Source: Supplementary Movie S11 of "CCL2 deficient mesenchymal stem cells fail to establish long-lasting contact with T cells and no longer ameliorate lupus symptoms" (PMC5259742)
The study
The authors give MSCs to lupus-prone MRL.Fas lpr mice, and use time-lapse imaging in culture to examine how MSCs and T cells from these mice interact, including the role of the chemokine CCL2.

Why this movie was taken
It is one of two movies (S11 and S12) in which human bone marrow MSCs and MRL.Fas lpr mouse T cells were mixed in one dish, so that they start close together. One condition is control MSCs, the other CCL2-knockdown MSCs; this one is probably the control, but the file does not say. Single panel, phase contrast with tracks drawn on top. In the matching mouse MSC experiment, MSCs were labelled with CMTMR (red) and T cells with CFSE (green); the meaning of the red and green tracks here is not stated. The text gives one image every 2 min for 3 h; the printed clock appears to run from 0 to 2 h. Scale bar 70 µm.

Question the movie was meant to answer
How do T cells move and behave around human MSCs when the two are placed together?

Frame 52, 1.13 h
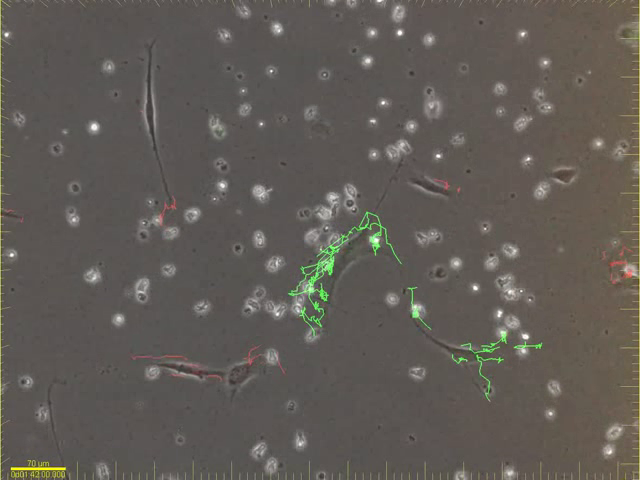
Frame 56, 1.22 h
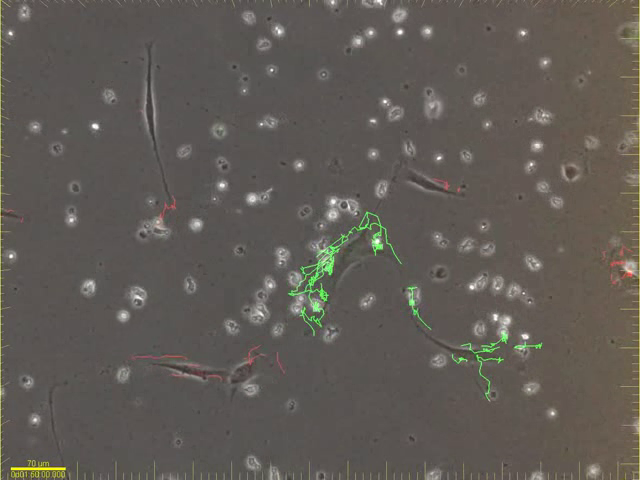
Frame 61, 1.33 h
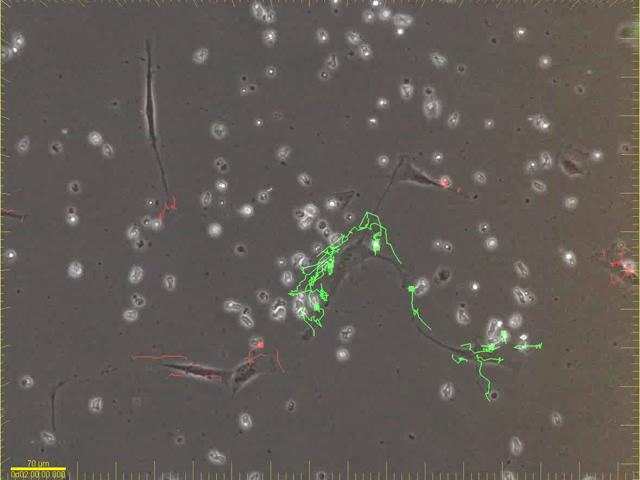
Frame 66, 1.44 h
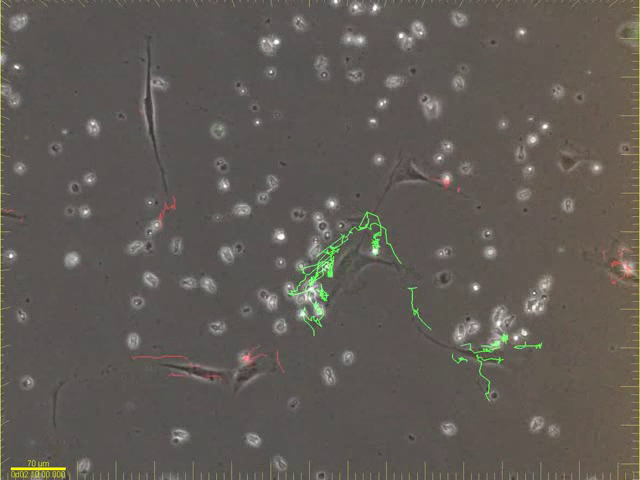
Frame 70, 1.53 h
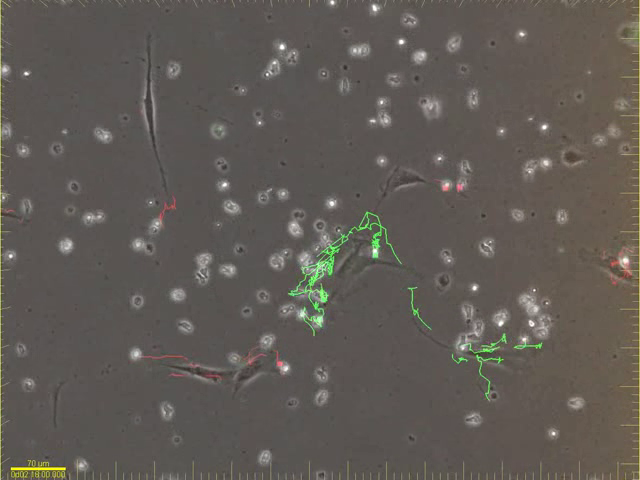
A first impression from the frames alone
A thin, triangular, phase-dark motile body crosses the field toward the central MSC, unlike either described cell type. Seen: a small, flat, dark wedge with almost no halo lies above the central MSC at about frame 52 and is a clear triangle by frames 56-62. It reaches the bend by about frame 66, having travelled roughly 120 µm in about 28 min (near 4 µm/min). Faint dark shapes farther up from about frame 44 lie on the same line. After it is lost at the MSC, a similar patch appears on the concave side near frame 75, and a dark triangle moves away from the MSC in frames 78-80, again nearly on the same line. The notes do not mention it. Known: adherent MSCs rarely crawl this fast, and motile T cells here are compact and bright-edged. Inference: it could be a flattened T cell, a contaminating myeloid cell, or a motile MSC cytoplast that crawls keratocyte-like. If the two segments are one body, it passed over or under an MSC with little change of heading. That identity is a guess.

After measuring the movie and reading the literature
Flat dark body crosses a stem cell
One very thin, triangular, halo-free body travelled almost straight across the whole field for about 110 minutes, crossing a stem cell on the way, but it follows the same direction as loose material in the dish, so neither self-driven crawling nor its identity is proven.

Untested first: no marker, nuclear dye or raw fluorescence channel is available, so the identity of this body cannot be settled. A test of passive drift was run and came out partly against crawling.

What is seen is one body in one movie. It is flat, dark, nearly halo-free and about 25 µm wide. It is at the top edge by frame 36, reaches the central MSC at about frame 66, emerges at frame 74, and leaves at the bottom at frames 90-91. At 2 min per frame that is about 110 minutes. It covered 548 µm net in 102 min, 5.4 µm/min, straightness 0.95. Three of 24 long unseeded tracks in S11 are this body. The reader's guess that the two segments are one body is well supported, since an outline is visible on the MSC at frames 69-71, though short gaps remain.

Is it crawling? Loose dark dots and T cells in S11 share its direction: 29 of 103 dot tracks move, at a mean heading of 62 degrees, and T cells head 73 degrees; the body heads 75. A few faint rings drift straight the same way at up to about 3 µm/min. So the steady heading is not proof of self-propulsion. In favour of crawling, the body is faster than every other loose object measured, accelerates while dot drift stays constant, has sharp edges, and sits among T cells with no common local motion. Those neighbours may be stuck down, so a flow remains possible.

The paper does not report it. Fig. S4 shows that the dish mixes green-stained control and red-stained CCL2-knockdown MSCs. The body lacks green, which argues against a control-MSC fragment; the red test failed on its own positive controls. T cells were purified without removing macrophages or NK cells (the last step is inference).

I favour a flat leukocyte from the spleen preparation at about 50%, with passive debris at about 23%, an MSC fragment at 15% and a small MSC at 9%. The nearest opened result is the fast-persistent mode of mouse dendritic cells. The body was found in 0 of 3 other movies tested; implanted copies were recovered in 24 of 36 trials in S12 and 18 of 36 in S9, so that absence is only moderately informative. The raw red channel and a nuclear dye would decide it.

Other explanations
1. Passive drift of a thin flake, membrane sheet or debris, about 23% (raised from 3% after). For: shared heading with dots (62 degrees, resultant 0.72) and T cells (73, resultant 0.51), straight-drifting rings, thin-line and rectangular shapes that could be tumbling, no deflection at the MSC. Against: faster than all other loose objects measured, sharp edges at MSC focus, accelerates when dots do not; it slows to 1.3-3 µm/min beside a round cell (frames 46-49), which fits either crawling or snagging.
2. Motile MSC fragment (cytoplast), about 15%. For: flat, halo-free, no visible nucleus. Against: enters from outside, no parent seen; no green excess (green-red -0.31 ± 1.01; random background 0.10 ± 1.57; central green-tracked MSC 2.54, S12 green MSC 4.98). The test cannot exclude a red-stained knockdown MSC: one small red-tracked MSC reads 0.02 and the lower-left red-tracked MSC reads +0.99, the wrong sign.
3. Small fast whole MSC, about 9%. Against: no thick body; MSCs in view move much less.
4. Other, about 3%.
A normal T cell that flattens briefly is effectively excluded: flat form for about 110 min, and the T cell covering it at frame 50 separates again. Two bodies instead of one: about 5%, independent of the list above.

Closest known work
Nearest opened: PMC10110959 (passages): mouse dendritic cells in 2D show a fast-persistent mode, 6.27 ± 2.66 µm/min. Same speed and persistence; differs in being identified cells in pure culture. PMC5810271 (passages): T cells under endothelium flatten and slow; here the body is flat in the open and not slowed overall. PMC13419584 (passages, a check, preprint): motile anuclear neutrophil cytoplasts in lung capillaries. PMC3179467 (passages): mouse macrophages motile on a Biostation; no speed obtained. PMC4552846, PMC3086868: search openings only, not opened. LEFT AS NEW: only that one such body, of unknown identity, crosses an MSC in a T cell-MSC co-culture.

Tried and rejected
My first claim that other tracks rule out drift was too strong: it compared speed but not direction, and a check itself contained straight drifting specks (for example 4.9 px/frame, 0.97; 4.3 px/frame, 0.92). Rerun with direction in a check. Brief T cell flattening rejected. S9 look-alike rejected as static. Checks gave no output and were rerun as 23 and 39. My first T cell tracker (median 0.49 µm/min) is biased to stationary cells; the a check tracker gives median 1.07 and 99th percentile 5.8 µm/min, so the body is at the fast end of tracked S11 T cells. In S11, 13 of 209 T cell tracks exceed 3 µm/min with straightness >0.85, so fast straight travel is not unique over short windows.

